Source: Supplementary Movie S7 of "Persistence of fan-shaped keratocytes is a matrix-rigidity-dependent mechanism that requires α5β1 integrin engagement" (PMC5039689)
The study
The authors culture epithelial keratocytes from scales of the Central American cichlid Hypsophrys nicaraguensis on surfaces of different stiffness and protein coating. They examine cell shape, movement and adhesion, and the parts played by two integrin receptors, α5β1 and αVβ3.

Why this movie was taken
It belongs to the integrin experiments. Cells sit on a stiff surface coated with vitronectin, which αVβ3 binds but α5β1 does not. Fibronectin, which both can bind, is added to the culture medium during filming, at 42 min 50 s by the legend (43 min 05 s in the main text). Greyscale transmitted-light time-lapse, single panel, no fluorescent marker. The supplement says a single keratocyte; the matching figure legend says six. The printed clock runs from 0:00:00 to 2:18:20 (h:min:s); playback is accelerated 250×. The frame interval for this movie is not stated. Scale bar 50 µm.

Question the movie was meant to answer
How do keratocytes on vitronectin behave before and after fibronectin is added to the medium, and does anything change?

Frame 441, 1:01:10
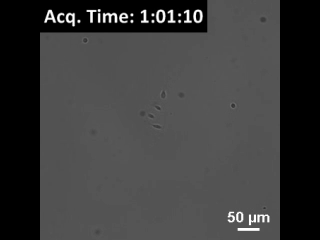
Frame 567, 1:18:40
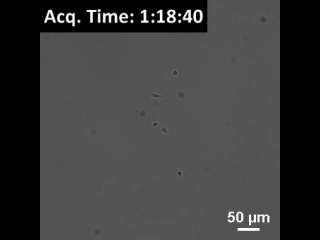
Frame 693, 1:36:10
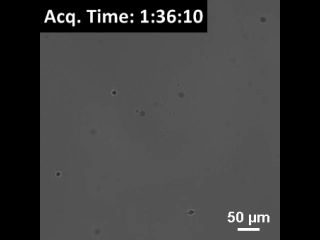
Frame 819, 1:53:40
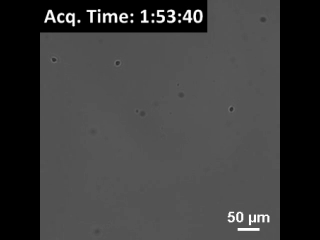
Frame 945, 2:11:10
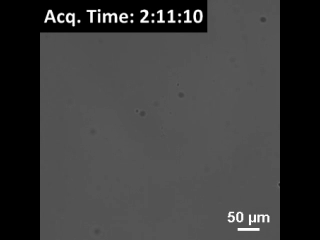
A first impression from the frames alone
After fibronectin, arms end by leaving lasting residues where they were anchored; on vitronectin alone they retracted cleanly. Seen: three small fixed specks match earlier cell ends. (1) The sliver broken from the uppermost cell's arm (about 1:13, present at 1:15:00) sits where a dot remains to 2:18:20. (2) A faint mark at the lower flank cell's outward end at 1:07:15 and 1:11:10 lies within about 1-4 µm of a dot that is plain from 1:18:40 to the end. (3) The inner end of the spindle cell at 0:51:10 lies where a tiny speck shows from 0:55:20 onward. The summary treated only the first as clearly cell-derived. In about 42 min of repeated retraction on vitronectin, no lasting dots were noted. Known: strongly adhering migrating cells can leave integrin-containing membrane tracks. Inference: with fibronectin, the rear contact may outlast the cell's own membrane or cytoskeleton, so release changes from unbinding to tearing. The residues persist for over an hour, so they look firmly attached. Debris brought in with the added medium is the main alternative, but would not be expected to match three arm ends.

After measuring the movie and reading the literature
Skin cells leave lasting specks when starting to crawl
In one movie, three of six fish skin cells each left a tiny piece stuck to the surface, for over an hour, when pulling in an arm or tail after fibronectin was added; none was seen in the 43 minutes before, but fibronectin itself cannot be separated from the cells starting to crawl.

The tests that would assign a cause, medium-only addition, α5β1 block on vitronectin, and membrane or integrin label, cannot be run on these files. I can say what three cells left behind, not why.

A keratocyte pulling in an arm can let go cleanly or leave a piece. Before fibronectin, six cells on vitronectin withdrew about 16 arms, counted by eye, with no residue seen. After it, 3 of 6 cells left one lasting residue each in about 12 retractions. The uppermost cell's arm front separates at frames 527-539, slides 4-5 µm and condenses. The lower flank cell leaves a faint patch at 461, which fades and becomes a compact dot after the cell comes close again. The right-hand cell's tail ends where a tiny dot is visible from 385. All three last to the end.

Two checks matter. Simulated dots as weak as the third were found at 186 of 236 vitronectin-phase arm positions, with none found when nothing was added, so the earlier absence is informative, though compression and diffuse patches were not simulated. The three dots lie within 2 px of area swept by bodies and arms, but two only just, and one weak new speck, 10 px away, fits no cell. Debris is very unlikely for the three dots, given their timing and visible separation.

The thread-and-bead sequence recurs in 1 of 3 other movies, file s6. Its blackout, length and scale bar fit the Movie S5 legend, fibronectin added on poly-L-lysine, so residues need not involve vitronectin. A fragment of unknown origin was already present there before addition.

Several measurements go against a fibronectin-specific switch from unbinding to tearing. Three of about 12 against none of about 16 gives p = 0.067, from non-independent events. About nine later retractions were clean, and gliding cells left no strong specks. Fibronectin, traction, migration and time change together, and the culture medium contained serum. I prefer ordinary incomplete rear release as these cells begin to move, at 0.65.

The source paper reports the start of migration; Fig. 5J, fully enlarged, and the full supplement text do not mark or mention residues. Nearest precedent is PMC5674152: migrasomes stay in place, carry active α5β1 and depend on α5 on fibronectin. Fibroblast tracks instead use β5 integrin. What remains new is the fish keratocyte case with a before-after record in the same cells: a new case of a known kind.

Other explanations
1. Fibronectin itself changes release from unbinding to tearing. For: 0 of about 16 before, 3 of about 12 after; the detection test makes missed vitronectin residues less likely; published α5-fibronectin link. Against: one-sided Fisher p = 0.067, events not independent (six cells, one movie); most later retractions clean; no strong specks on gliding tracks; fibronectin, traction, migration and time change together; the culture medium contained 10% serum, so the earlier phase may not have been fibronectin-free (unstated for filming). The p = 0.008 in a check assumed five residues, two not matched to a retraction, and is withdrawn. About 0.2.
2. Debris in the added medium. Against: dots appear about 10, 21 and 30 min after addition, at withdrawing ends; chance of dots 1 and 2 both lying within 2 px of swept area is about 0.7% if positions are uniform. For: (206,57) is unexplained. Below 0.05 for the three dots.
3. Vitronectin residues formed but were hidden or re-absorbed. For: swept body area 0.8% before against 4.5% after; 22% of arm pixels exposed less than 5 min; dots 1 and 2 needed minutes to condense, and a diffuse patch is harder to find than the simulated dots. Against: 186 of 236 simulated weak dots were found. About 0.1 as main explanation.
4. Compression, focus or drift artefact. Against: stable reference marks and contrast. Below 0.02.

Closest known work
Nearest, opened: PMC5674152. Migrasomes form on retraction fibres and stay where formed, with active α5β1; NRK cells make more on fibronectin than laminin or collagen, and α5 knockdown reduces them on fibronectin. Same: adherent remnant at a retracting end, fibronectin-linked. Differs: labelled mammalian cells on pre-coated surfaces. Left as new: fish keratocytes, and a before-after record in the same six cells.
PMC10431708 (opened by keyword): fibroblast membrane tracks, stable for days, carry β5 but not β1 or β3 integrin; so the anchor here cannot be assumed to be α5β1.
PMC3086868 (opened by keyword): adhesion strength alters keratocyte shape; residues not in the passages returned.
PMC4796868 and PMC11473597: abstracts only.

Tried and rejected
Automatic arm counting failed (0 vitronectin retractions although many are visible). My first chance estimate used body-swept area; a check showed dots 1 and 2 lie 9 px from bodies, so it was replaced by the body-and-arm test. The five-residue p value was withdrawn. Dot-1 measurement at frame 557 was spoiled by a passing cell. One reference disc's late centroid shift coincides with dot 2 entering its window. Searches found no direct keratocyte report, but cover only open-access titles and abstracts.

